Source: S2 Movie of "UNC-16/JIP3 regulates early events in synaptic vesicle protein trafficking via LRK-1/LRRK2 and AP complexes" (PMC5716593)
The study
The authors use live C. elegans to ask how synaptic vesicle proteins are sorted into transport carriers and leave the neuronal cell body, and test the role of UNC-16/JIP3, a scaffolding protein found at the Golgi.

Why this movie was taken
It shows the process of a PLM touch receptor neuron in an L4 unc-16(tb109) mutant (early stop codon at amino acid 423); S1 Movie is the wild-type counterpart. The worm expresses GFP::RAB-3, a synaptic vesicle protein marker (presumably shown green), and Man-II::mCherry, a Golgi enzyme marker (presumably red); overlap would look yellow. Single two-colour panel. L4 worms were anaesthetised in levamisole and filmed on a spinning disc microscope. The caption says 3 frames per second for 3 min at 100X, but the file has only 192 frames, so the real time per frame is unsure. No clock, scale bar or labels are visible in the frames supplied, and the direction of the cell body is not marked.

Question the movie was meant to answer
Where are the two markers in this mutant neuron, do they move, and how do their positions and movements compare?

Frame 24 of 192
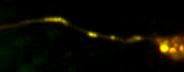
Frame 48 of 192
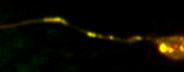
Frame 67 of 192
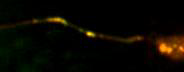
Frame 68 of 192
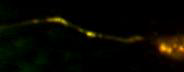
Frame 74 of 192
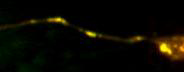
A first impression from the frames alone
Carriers hop between two fixed stopping places, the bend and the original middle-spot site. Seen: the first carrier pauses at the bend at 29 to 34 and then reaches the middle spot. Later tails gather into bodies at about the same bend. Carriers at 123 to 124 and 143 to 151 reappear near the old middle-spot site, the fourth joins the body parked there by 164, and it stays to 192. The stretch between the two places is crossed fast, often within about a frame. Stopping places outlive the membrane that occupied them, since the middle spot left by 63. This points to something fixed in the process, perhaps microtubule ends or a local constriction (inference). Known from the cited work: RAB-3 carriers pause at microtubule ends in other C. elegans neurons.

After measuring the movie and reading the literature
Carriers stop often; fixed stopping places not shown
Four membrane carriers leaving one mutant worm nerve cell body stop and start along the fibre, but their stops are too few and too scattered to show two fixed stopping places, and why they stop was not tested.

The tests that would decide this finding are missing or came out against it. There is no microtubule label or electron microscopy, and only four carriers in one neuron. The pause-position test does not show clustering: 2 of 6 pauses, leaving out arrivals onto a parked body, lie within 2.5 px of the two named places (P = 0.53). With so few pauses it cannot exclude fixed sites either.

What is seen is stop-and-go movement outward from the innermost spot to the compact deposit. At the bend, all four carriers are detectable, for 8, 3, 2 and 3 frames; only the first is a clear pause. The others could be brief lingering or passage over a standing haze.

At the middle site, two carriers met a parked body. The fourth joined and stayed, with the signal rising from about 551 to 832-995. The first overlapped for about four frames, after which a small body left, so it may have gone through. Two carriers met a visibly empty site: the second passed at 2.5-4 px per frame, and the third stalled about 4 px short and then parked about 2 px from the old position. Long stays are thus 1 of 2 with a body present and 1 of 2 without. That neither shows a fixed structure nor shows that parked cargo causes the stop.

Further pauses lie at about 101, 105, 108 and 118.5. Crossing from bend to middle site took about 5, 3, 8 and 2 frames, not usually one. A weak signal, about 7 units against 43-45 when occupied, stays at the emptied site, so the statement that the place outlived all its membrane is not secure.

Evidence favouring the first reader is also on record: the third carrier's re-parking, short excess at the bend in all four, and looser pause counts of 4 of 8 (P = 0.16) and 5 of 8 (P = 0.04), the last with dependent events.

I commit to ordinary stop-and-go transport with scattered pauses, at about 0.65; the cause is untested. The source paper very probably plots this recording in Fig 1d, and the passages read do not discuss stopping sites. Figs 3b, 4b and 5b give only bars for this marker pair. The nearest known work shows RAB-3 carriers both passing and pausing at microtubule ends in DA9, using at least 10 traverses and 5 pauses per site. What is left as new is one re-parking, too little for a claim.

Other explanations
(a) Stationary cargo holds arriving carriers: about 0.35 as a mechanism within the explanation above, not exclusive of it. For: C4 joined and stayed; C1 overlapped for 4 frames; weak residual signal at the site. Against: long stay is 1 of 2 at the occupied site and 1 of 2 at the empty one, so the movie does not separate it from a structural stop. My first report gave this too much weight. (b) Fixed structure at the middle site (microtubule end, swelling, constriction): about 0.2. For: C3 re-parked there. Against: C2 passed, C3 stalled short first, 2 px offset, residual signal; but passing alone does not exclude a microtubule end. (c) Fixed stop at the bend: about 0.1. For: C1's 8 frames, short excess in three others. Against: only 1 of 4 a clear pause; bright standing haze there. (d) Drift, focus or compression: about 0.05. Against: coherent drift and intermediate positions.

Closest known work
PMC7873188 (opened), nearest: GFP::RAB-3 carriers in C. elegans DA9 pass or pause at the same positions, taken as microtubule ends, with at least 10 traverses and 5 pauses per site; it cites Yogev et al. 2016 (not opened). Same: RAB-3 carriers pause, and some pass. Differs: DA9 and many events; here four carriers in one unc-16 PLM, no microtubule label. PMC6823667 (opened): review, stationary cargo and actin-rich regions impede moving cargo (citing Sood et al. 2018, not opened); same possible mechanism, not tested here. PMC5716593 (source, opened): kymograph plotted, stopping sites not discussed in the passages read. PMC11234195 (title and abstract only): PLM vesicle turning at the branch point. Left as new: only one re-parking at a vacated site, too little for a claim.

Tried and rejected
Automatic count of emptied and refilled sites in S3, S4, S6 (16/22, 5/13, 13/28): not validated on visible cases, and flicker can create events; if real it would favour reuse of sites generally, so it is reported but unused. P = 0.04 count rejected for non-independence. My first statement that three carriers show no bend pause was narrowed after a check. My first preference for blocking by parked cargo was lowered because the counts are 1 of 2 against 1 of 2. Registration of whole frames not used for drift; the deposit centroid can itself shift as carriers join. Red and green were not compared separately because colour is block-compressed. First script for other movies failed, rerun in a check.

